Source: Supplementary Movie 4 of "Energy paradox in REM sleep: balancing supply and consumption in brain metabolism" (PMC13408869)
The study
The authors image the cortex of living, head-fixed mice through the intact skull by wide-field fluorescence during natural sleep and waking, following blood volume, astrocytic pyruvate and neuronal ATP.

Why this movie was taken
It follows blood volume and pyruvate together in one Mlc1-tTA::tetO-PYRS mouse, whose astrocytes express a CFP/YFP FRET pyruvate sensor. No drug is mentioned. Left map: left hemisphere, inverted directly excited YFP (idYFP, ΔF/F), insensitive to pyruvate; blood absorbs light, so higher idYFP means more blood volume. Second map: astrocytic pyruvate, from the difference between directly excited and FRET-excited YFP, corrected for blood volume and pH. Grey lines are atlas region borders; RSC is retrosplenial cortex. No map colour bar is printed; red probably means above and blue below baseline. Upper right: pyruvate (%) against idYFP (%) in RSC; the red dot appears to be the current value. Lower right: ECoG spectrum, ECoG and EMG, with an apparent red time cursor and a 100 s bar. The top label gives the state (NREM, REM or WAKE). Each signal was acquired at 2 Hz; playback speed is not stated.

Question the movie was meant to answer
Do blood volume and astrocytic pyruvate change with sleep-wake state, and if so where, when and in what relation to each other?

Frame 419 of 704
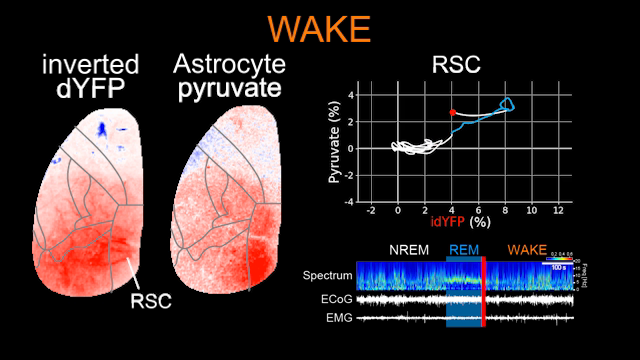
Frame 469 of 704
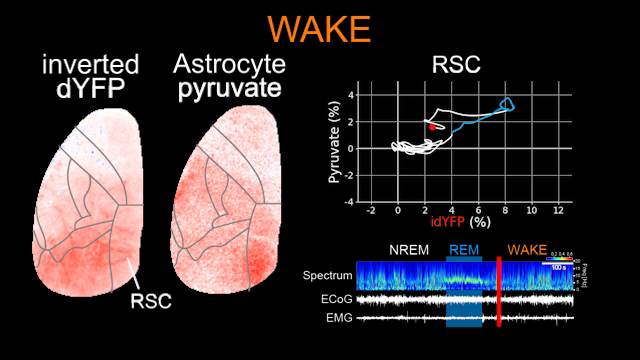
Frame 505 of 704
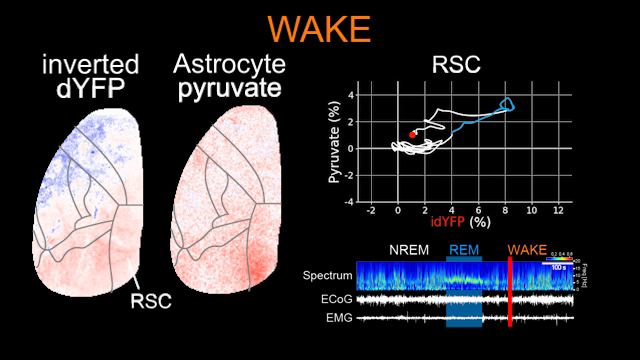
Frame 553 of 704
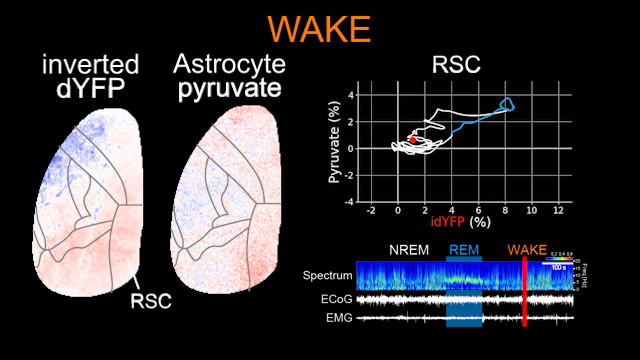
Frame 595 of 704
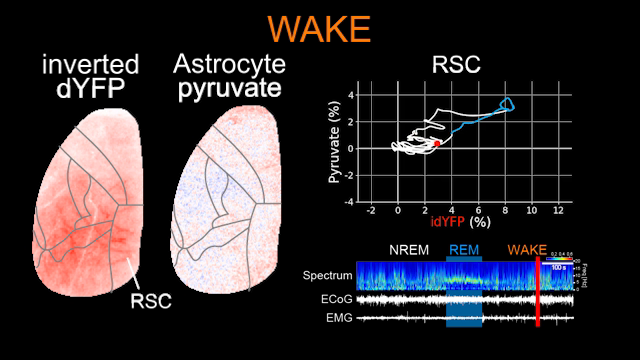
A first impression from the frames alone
RSC pyruvate outlasts blood volume after REM, with a decay close to one slow exponential. Seen: idYFP halves within about 13 s of waking, but RSC pyruvate is still about 2.7% at frame 419, 1.6% at 469, 1% at 505 and 0.65% at 553, although blood volume rises and falls in between. At about 1% idYFP in NREM, pyruvate was near zero. Inference: these readings roughly fit one decay with a time constant of about 75 to 95 s (1 s per frame, depending on assumed baseline). First-order clearance by oxidation or export could set this, making the remnant a metabolic memory of the preceding REM. Continued waking glycolysis, slow sensor unbinding or slow pH recovery are alternatives.

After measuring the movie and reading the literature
Astrocyte pyruvate lingers after REM, as paper reports
In the one REM episode of this movie, blood volume at the back of the cortex falls within seconds of waking while the astrocyte pyruvate signal takes a few minutes to fade; the paper already reports this, and the single time constant and its cause are not established.

After REM sleep the retrosplenial cortex loses its extra blood quickly but keeps its extra astrocytic pyruvate signal for minutes. This is seen in 1 of 1 transitions, in one mouse. What causes it is untested: the movie has no second episode, blocker, sensor off-rate, pH or oxygenation control.

Frames are about 1 s apart. From the WAKE label at 405, idYFP falls from 8.26% to 2.80% in 26 s. Pyruvate is 2.92% at waking, 1.59% at 469, 1.00% at 505 and 0.62% at 553, against 0.08 ± 0.25% in NREM, although blood volume rises and falls in between.

The exponential is a fair summary, not a law. Frames 405-600 give 89-96 s, but starting after the hump at 425 with a free baseline gives 66 s; all windows span 62-147 s and residuals are strongly autocorrelated. Posterior RSC decays with tau 88 s (72-117) and anterior RSC with 48 s (36-66); unsaturated posterior pixels give 77 s. Slow ECoG power returns from about 575 although the label still reads WAKE.

One measurement went against my earlier reading. Lateral cortex rises after waking beyond its NREM range in 2 of 7 boxes, but this lateral signal follows falls in blood volume by 0-4 s in NREM too. It may be arousal-linked pyruvate or a vascular residue, so I no longer call it a waking pulse. It also shows the correction, whose SNP/REM validation is shown only in an ATP mouse, may be imperfect on fast changes.

The slow RSC tail is harder to explain that way. Its slope against blood volume is only about 0.07, a low-pass copy of blood volume fits poorly, and after waking the fYFP-dYFP difference has the opposite sign in the ATP movie, where ATP is above baseline within about 8 s. That comparison is across mice and cell types. Real leftover pyruvate in posterior RSC is the best reading, about 60%; slower clearance and continuing production cannot be told apart.

The paper reports the finding: blood volume promptly returns, pyruvate declines gradually, with hysteresis and a contrast to ATP. Fig. 8d plots what looks like this recording, bump included, and Supp. Fig. 7a shows WAKE values by episode in three mice. The same group described slow pyruvate decline after seizures. What remains is an imprecise time constant and a posterior-anterior difference from one episode.

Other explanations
1. Continued waking glycolysis holding the signal up (about 18%). For: the signal rises or humps near 421-435 in several regions. Against: posterior RSC shows no waking step (-0.04, inside the NREM range) and shares little of the anterior component. Not excluded.
2. Blood-volume or oxygenation residue (about 14%; raised after the new test). For: the correction is one linear scaling fitted on NREM; its SNP/REM validation is shown only in an ATP mouse; lateral pyruvate follows blood-volume falls by about 0-4 s in NREM and late waking, so a fast vascular-linked residue, or arousal-linked pyruvate, exists in this signal; excitation at 430 and 505 nm can be absorbed differently as oxygenation changes (established knowledge). Against it as the slow tail: in RSC the pyruvate/idYFP slope is 0.08 in NREM and 0.07 in the decay; the lateral component is brief; after waking fYFP lies below dYFP in the PYRS mouse and above it in the ATP mouse. Limit: different mice and cells.
3. Slow sensor unbinding (about 5%). For: the paper gives Kd 26 µM but no off-rate in the Methods I read. Against: RSC signal falls 2.86 to 2.10% in 12 s and anterior RSC decays with tau 48 s, which a 90 s off-rate could not allow; but that fast fall may itself be vascular residue, so this is not a kinetic measurement.
4. Slow pH recovery (about 3%). Against: dYFP scaling is meant to remove it; the related sensor Pyronic is little affected by physiological pH. Not controlled here.
5. Low-pass copy of blood volume: best filter (tau 26 s) has rms error 0.40%, lags the REM rise (1.56 against 2.35 at 321) and falls short in the tail (0.72 against 1.00 at 505). Rejected as a full account.

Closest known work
PMC13408869 (source, opened) is nearest: same event, same contrast with blood volume and ATP, group data. Left as new: only a fitted, imprecise time constant and its difference between posterior and anterior RSC in one episode. PMC11923518 (opened; same group and sensor mouse): after hippocampal seizures astrocytic pyruvate rises fast, changes slowly over minutes, then plateaus for up to about 40 min, attributed tentatively to recovering MCT efficiency; trigger, region and time scale differ. PMC4294128 (opened): cortical extracellular lactate modelled with saturating exponentials over sleep states, rising in wake and REM, falling in SWS; lactate, not pyruvate, and no decline in wake. PMC7477120 (opened): neuronal ATP falls and blood flow rises in REM; no astrocytic pyruvate in the passages read. PMC3897509 (opened): Pyronic and pyruvate clearance in cultured cells; not sleep. PMC11252394 (abstract only): astrocytic MCT4 and lactate in lateral hypothalamus over sleep/wake.

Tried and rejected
Linear decay (rms 0.261 against 0.153). Single low-pass filter of blood volume (rms 0.40). Decay residuals against lagged idYFP: at most 0.24 over ±10 s, so no clear leakage in RSC. My earlier idea of a waking-specific lateral pulse: withdrawn. Only 2 of 7 boxes exceed the NREM range; it follows blood-volume falls in NREM as well; of 6 large idYFP falls, lateral MOp/SSu was higher afterwards in 6 of 6 (two in NREM), lateral barrel in 3 of 6. The first dot tracker locked on to the red idYFP label. The lateral-MOp blood-volume colour trace was discarded because the box fell off the left map. ATP value at frame 521 (-7.72%) is probably a tracking error. Movies 1-3 not opened: their legends describe no metabolite signal.

